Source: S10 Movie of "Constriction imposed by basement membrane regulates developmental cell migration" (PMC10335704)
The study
The authors film border cells, a small group of cells that moves between the large nurse cells towards the oocyte in the Drosophila egg chamber, and test how the mechanics of the surrounding tissues relate to this migration. Dissected egg chambers are cultured and imaged live.

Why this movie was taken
To look at the possible role of nurse cell cytoplasmic pressure. Three egg chambers are stacked: control (labelled wt, top), dicephalic mutant (dic1, middle) and kelch mutant (labelled kelDE1, written KelED1 in the paper, bottom). Earlier work reported reduced nurse cell pressure in dic1 and increased pressure in the kelch mutant. Imaging is bright field, with no fluorescent marker; the drawn magenta/red outline marks the border cell cluster. Anterior is left and the oocyte is at the right. The clock (h:min) runs from 00:00 to 02:24; the methods give a frame every 3 to 4 min. The bottom panel is black in the last frame. Scale bars 20 µm.

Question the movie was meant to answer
How do border cells move in egg chambers with altered nurse cell cytoplasmic pressure, compared with control?

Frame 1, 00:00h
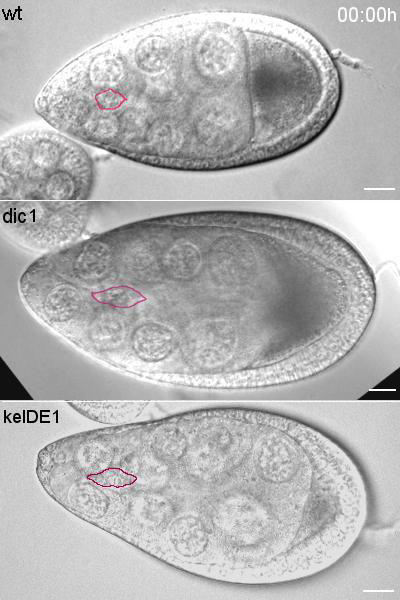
Each egg chamber is a germline cyst of nurse cells and one oocyte inside a follicular epithelium. The nurse cells, recognisable by their large, granular polyploid nuclei, supply the oocyte with cytoplasm through ring canals. From other work, border cells are recruited at the anterior epithelium by polar cell signals, detach as a small cluster, and squeeze between nurse cells, gripping them through E-cadherin and following oocyte-derived ligands of the receptors PVR and EGFR. To advance they must part tightly apposed nurse cells, so the pressure inside those cells could resist or shape their movement. The mutants test this: dic1 is reported to lower the pressure, kelch to raise it. Kelch organises ring canal actin, and its loss obstructs flow into the oocyte.

All three clusters have already left the anterior tip and lie among the anterior nurse cells, with most of the route still ahead. They taper at front and rear, as expected of cells wedged along a nurse cell junction; the mutant clusters look more elongated, though one outline each cannot link that to pressure. The kelch oocyte is a small posterior cap, consistent with poor cytoplasmic transfer, whereas this dic1 chamber has a large posterior oocyte. Pressure itself is invisible here, and speed cannot yet be judged.

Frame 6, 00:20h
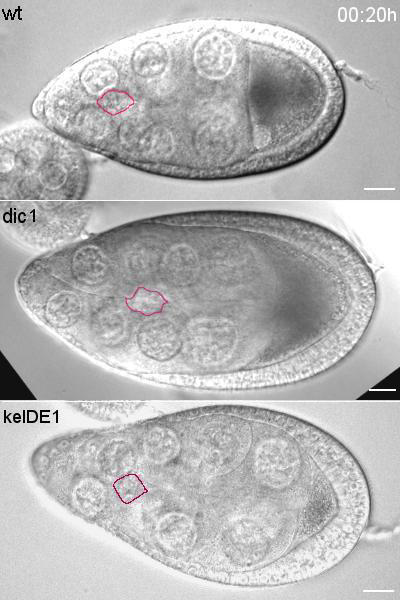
All three border cell clusters are advancing between nurse cells toward the oocyte, but by different amounts. Measured against the anterior tip, the control cluster gains only about 5 µm, the dic1 cluster more than 20 µm and the kelch cluster perhaps 10 to 15 µm. The kelch chamber also tilts early on, so its figure is rough.

In both mutants the rear moves further than the front, so the clusters shorten into compact shapes, probably because actomyosin contraction pulls the trailing cells in. The dic1 cluster stays stretched until about 12 min, then draws in a thin tail. The kelch cluster becomes three-pointed at 12–16 min, dented along the flank that faces a nurse cell nucleus and bulging toward the other side, before rounding up; its cells probably mould to the nurse cells around them. The control cluster extends a forward point and loses it by 16 min, perhaps a protrusion probing the next junction.

The mutant elongation noted at the start was therefore transient. Both mutants outpace the control here, so one chamber each shows no simple relation between reported pressure and speed.

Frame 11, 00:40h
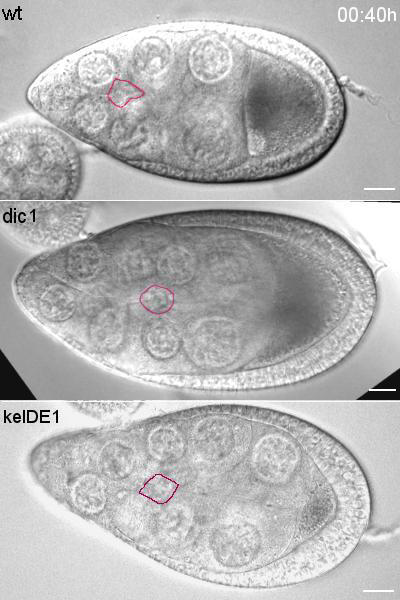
The border cells advance in bouts, and the ranking has changed. The kelch cluster gains most, about 20 µm against the anterior tip. It hardly progresses from 24 to 32 min, is long and narrow at 36 min, then is compact again by 40 min, between the next pair of nurse cell nuclei. This sequence suggests cells squeezing through a tight junction and rounding up where nurse cell corners leave more room. Some large nurse cell nuclei also shift, so tissue movement may contribute.

The dic1 cluster gains about 10 µm, mostly by 28 min as its rear draws in. It then nearly stalls, and a forward point at 36 min is gone by 40 min, probably a protrusion that found no lasting grip.

The control cluster gains roughly 8–9 µm, mainly after 32 min. Its forward point at 24 min retracts; another present from 36 min accompanies the advance.

Reported high pressure thus does not block this kelch cluster; junction geometry may set the pauses.

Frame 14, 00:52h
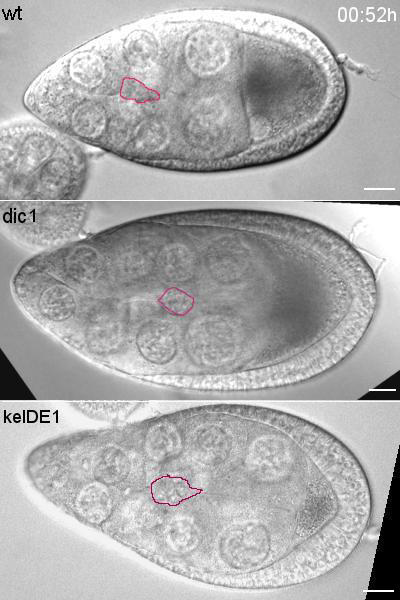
All three border cell clusters keep advancing, and the dic1 cluster has left its stall to lead this interval, with about 15 µm gained against the anterior tip versus roughly 11 µm each for control and kelch. Leadership has thus switched again, which fits stop-and-go movement better than a fixed speed set by genotype.

The kelch cluster shows the cycle most clearly: its front extends by 44 min, the rear catches up by 48 min, and a narrow point then reaches some 10 µm further between nurse cells. This suggests Rac-driven actin protrusion and adhesion followed by myosin-driven retraction, though neither can be seen here.

The control cluster first loses its forward point, moves as a compact body by 48 min, then stretches a new front between the second pair of nurse cell nuclei. That chamber also tilts, so its gain is approximate. The dic1 cluster stays compact and moves front and rear together, so long protrusions visible at this resolution are not required for its progress.

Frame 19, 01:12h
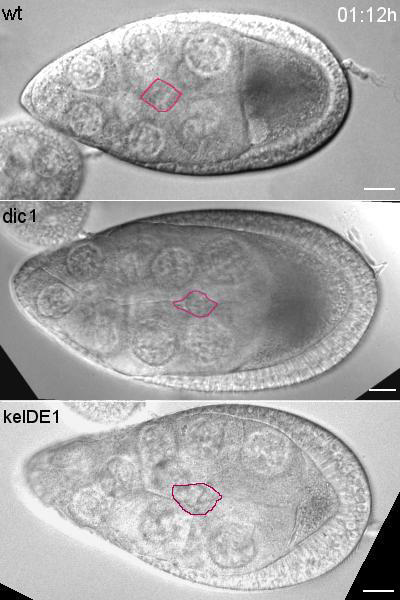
All three border cell clusters keep advancing toward the oocyte, now at nearly equal pace: about 14–16 µm each over 20 min, roughly 0.7–0.8 µm/min. This weakens any reading of the earlier lead changes as effects of nurse cell pressure.

The timing still differs. The control cluster makes most of its gain by 01:04, partly exaggerated then by chamber movement. It then nearly stalls as a compact diamond past the second pair of nurse cell nuclei. The kelch cluster first draws in its rear, becoming compact by 01:04–01:08, then broadens and lengthens again. The dic1 cluster slows after 00:56; its rear tail holds from about 01:04 while the front creeps on, stretching it into a spindle. The trailing cells probably still adhere to nurse cells there.

Behind both mutant clusters, a thin nurse cell interface runs to the rear, consistent with nurse cells closing together once border cells have passed. Shifting focus in the kelch chamber makes its shape changes less certain.

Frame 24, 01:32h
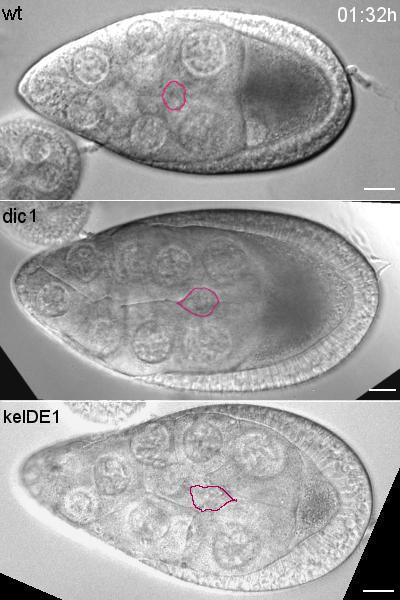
The three clusters part ways again: the dic1 border cells, reported to face lower nurse cell pressure, nearly stall, while control and kelch cells each gain about 11 µm. The dic1 cluster nets only about 2 µm and stops just as it enters the space between the last pair of large nurse cell nuclei. Its front probes about 5 µm further by 01:16 and holds until 01:24, then withdraws and blunts, while a short tail keeps its place on the nurse cell interface behind. The rear probably stays anchored while the front loses its grip, or the passage ahead resists it. Reportedly low pressure evidently does not guarantee easy passage.

The control cluster extends its front at 01:16, retracts it by 01:20, then draws in its rear. By 01:32 it is wider than long, between the second and last pairs of nurse cell nuclei, perhaps filling a roomier multicellular junction.

The kelch cluster stretches to about 40 µm by 01:24 with its rear still held, rounds up by 01:28, then moves rear and front ahead by 01:32. Nearby nurse cell nuclei change focus, so the size of this last step is approximate.

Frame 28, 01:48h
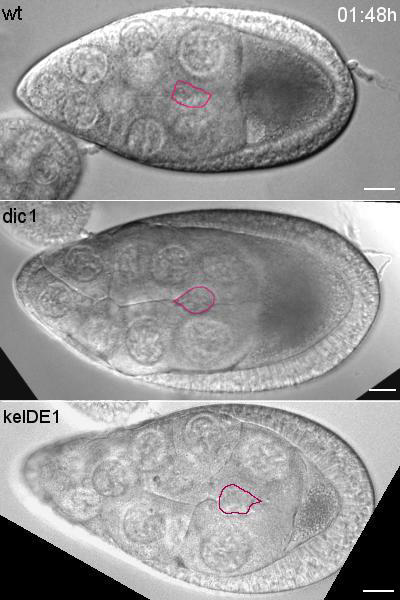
The dic1 border cells remain stuck between the last large nurse cell nuclei, while the control and kelch clusters now enter the same region of their own chambers and keep going. The dic1 cluster even slips back 2–4 µm against the anterior tip. It rounds up by 01:40, then regains a rear point on the interface behind, and no lasting front protrusion forms. The tissue around it changes too: a dark seam strengthens between the nurse cells and the follicular epithelium on one side, as if the germline were loosening from its neighbours. Now about half an hour long, the stall could reflect weak forward traction, a local barrier or this change in the substrate; one chamber cannot separate these.

The control cluster gains about 12 µm. It first swings sideways, then advances mostly by 01:40; afterwards its front creeps ahead, leaving it longer than wide, probably as it leaves a roomier junction.

The kelch cluster gains about 15 µm, narrowing, widening and narrowing before rounding up behind a small front point. Nurse cell interfaces meet close behind its rear, consistent with cells closing there, though focus shifts.

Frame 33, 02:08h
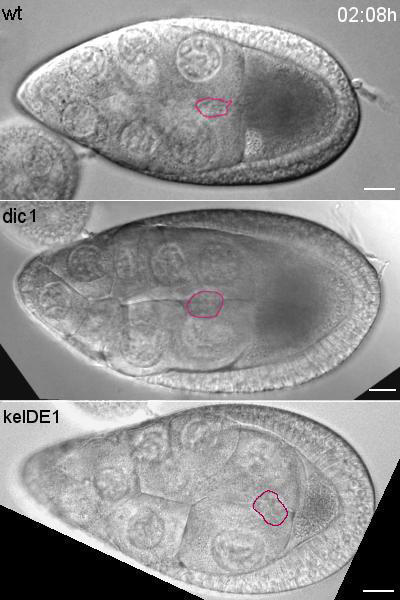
All three border cell clusters now approach the oocyte, and the kelch cluster has all but reached it. It gains about 20 µm, the most here, despite reportedly higher nurse cell pressure. Its pointed front advances until 02:00, then pauses near the oocyte; by 02:08 the rear has pulled in and the cluster is broader than long, a few µm from the oocyte boundary. It probably flattens there.

The control cluster widens at 01:52, moves mainly until 02:00, then slows, netting about 14 µm and stopping some 6–8 µm short of the oocyte.

The dic1 border cells begin to break their stall. A front point reaches forward by 01:56 along the nurse cell interface ahead, and only between 02:04 and 02:08 does the rear let go. The front has so far only regained ground it held at 01:24 and then lost; what differs is that the rear now follows. The net gain is just 6 µm. This fits either renewed forward grip or release of a held rear. The seam between nurse cells and follicular epithelium keeps darkening meanwhile, so the cluster resumes even as the tissue loosens. Reported pressure still fails to predict who leads.

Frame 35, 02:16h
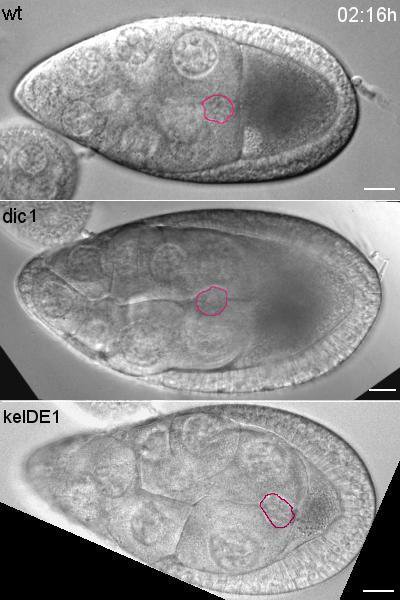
The control and kelch border cells are finishing their migration, while the dic1 cells have resumed theirs. By 02:12 the front of the kelch cluster bears a blunt point at the oocyte edge. By 02:16 the cluster lies against that edge, at the resolution of bright field, and remains broad along it. It gains only a few µm, as expected of cells whose path now ends at the oocyte surface, the source of their guidance ligands; this oocyte is small, yet it is still a target they can reach.

In the control cluster the rear draws in first, by 02:12, while the front barely moves. The cluster then broadens into a rounded body about 3–5 µm short of the oocyte, probably through contraction as it enters a wider space.

The dic1 rear advances about 8 µm and the front 3 µm, so the cluster rounds up with a little over 20 µm still to go. The front is only now back at the furthest point it had reached during the stall. Continued rear release suggests that the stall has ended. Its lag reflects that pause more than a uniformly slow pace, and one chamber cannot tie it to low pressure.

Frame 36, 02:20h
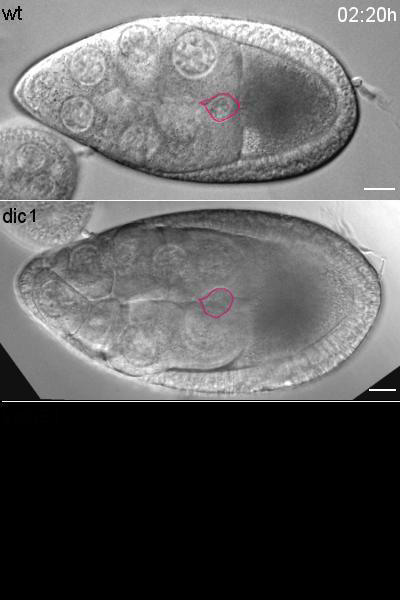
The control border cells make the last step to the oocyte, and the dic1 cells keep advancing behind them, both led by the front. The control front moves about 4 µm and comes within a micrometre or two of the oocyte boundary, while a thin tail stays behind between nurse cells. The dic1 front gains about 5 µm and its rear only 1–2 µm, so this cluster too tapers back onto the nurse cell interface it has just travelled, with some 15–20 µm left. The dic1 front now passes the furthest point it reached during its stall, so the cells are covering new ground.

This reverses the rear-led rounding of the previous interval. Probably protrusion and new grip now pull the front on while a trailing cell still adheres to nurse cells. The control focus shifted, so its tail may partly be newly in view.

The kelch recording has ended, with its cluster last seen at the oocyte. Reportedly high pressure did not prevent arrival in that chamber, and the dic1 cells, though late, are still moving.

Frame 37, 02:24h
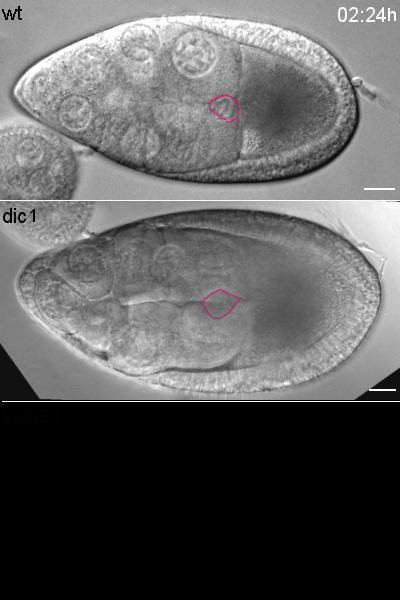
The control border cells complete their arrival by drawing in the rear: the tail between the nurse cells disappears and the back moves up about 6–7 µm, while the front holds within a micrometre or two of the oocyte. The rounded cluster suggests that trailing adhesions let go and contraction gathered the cells at the end of their path. Nurse cell nuclei change focus, so part of the tail's loss may be optical.

The dic1 border cells are still travelling. Their front gains about 4 µm and sharpens to a point along the nurse cell interface ahead, and the rear follows by about 2 µm, leaving roughly 10–15 µm to the oocyte. A second front-led step supports working forward grip, even though broad seams now separate some nurse cells from each other and from the follicular epithelium.

At the end, the control and kelch clusters have reached the oocyte region, and dic1 lags mainly because of its long stall. In these single chambers, reportedly high pressure did not prevent migration and low pressure did not speed it; neither shows that pressure caused the difference.

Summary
Border cells travel as a cluster between nurse cells toward the oocyte. From other work, they grip the nurse cells and follow oocyte-derived signals. All three clusters had left the anterior tip at 00:00 and moved in bouts, with front extension and rear retraction often separated in time. This suggests cycles of protrusion, grip and contraction, though no molecules are visible here.

By 00:52 the dic1 and kelch clusters had each gained about 45–48 µm relative to the anterior tip, against about 25 µm for control. The three then kept similar pace until 01:12. The dic1 cluster stalled from about 01:12, between the last large nurse cell nuclei, until its rear released after 02:04; its front passed its earlier furthest point only at 02:20. Meanwhile the control and kelch clusters continued between the last nurse cells. The kelch cluster was at the oocyte edge by 02:16, and control came within a micrometre or two by 02:20, drawing in its tail by 02:24. The dic1 cluster was then still advancing, about 10–15 µm short.

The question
The movie answers partly. Border cells migrate in both mutant chambers. By 02:16 the net gain against the anterior tip was roughly 84 µm in control, 72 µm in dic1 and 114 µm in kelch. The control tip itself moves away as that chamber lengthens, which inflates the control figure: without this reference, control and dic1 both average about 0.5 µm/min and kelch about 0.8. Measured as the gap between front and oocyte, control closes about 75 µm, dic1 about 70 and kelch nearly 110. Comparing 00:00 with 00:52 shows both mutants ahead, 01:32 shows dic1 stalled, and 02:16 and 02:24 show the finish. So dic1 is last because it pauses and because its larger chamber starts it farther away (about 90 µm, against 80 µm in control), not because it is slower overall. The kelch cluster's arrival shows that reportedly raised pressure did not block migration here. Controls in two other movies of this study average roughly 0.35–0.5 µm/min, so chambers differ even without altered pressure. Pressure was not measured in the movie, there is one chamber per genotype and the chambers differ in size, so no causal effect is established.

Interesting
1. The dic1 germline seems to lose tight contact during the stall. A dark seam between nurse cells and follicular epithelium strengthens steadily from about 01:30 to the end, and interfaces between nurse cells become broad seams by 02:16–02:24. In kelch the interfaces also sharpen but stay thin. Weak adhesion, low turgor or decline in culture could cause this; focus may exaggerate it. Confidence is moderate that the seams grow, low for the cause. Test with membrane and E-cadherin markers and extracellular dye in 3D.

2. The path itself differs and changes. Kelch border cells face roughly 110 µm because the oocyte is small, so guidance works over this distance. The control chamber lengthens by about 25 µm, kelch by roughly 10 µm and dic1 by only 5–7 µm. Other work links nurse cell pressure to anterior elongation, with dic chambers elongating less but kelch chambers more than wild type [PMC7703951]; the dic1 chamber fits, this kelch chamber does not clearly. Confidence is high for the paths, moderate for the lengthening, as tilt and a defocused kelch tip interfere. Test with stage-matched replicates, basement membrane landmarks and direct pressure measurements.

3. Pauses and shape changes may follow nurse cell junction geometry: clusters often narrow between nuclei and round up beyond them, and the dic1 stall lies at one such passage. Confidence is low to moderate, since nuclei only hint at junctions. Test by mapping membranes in 3D while imaging border cell actin and myosin.

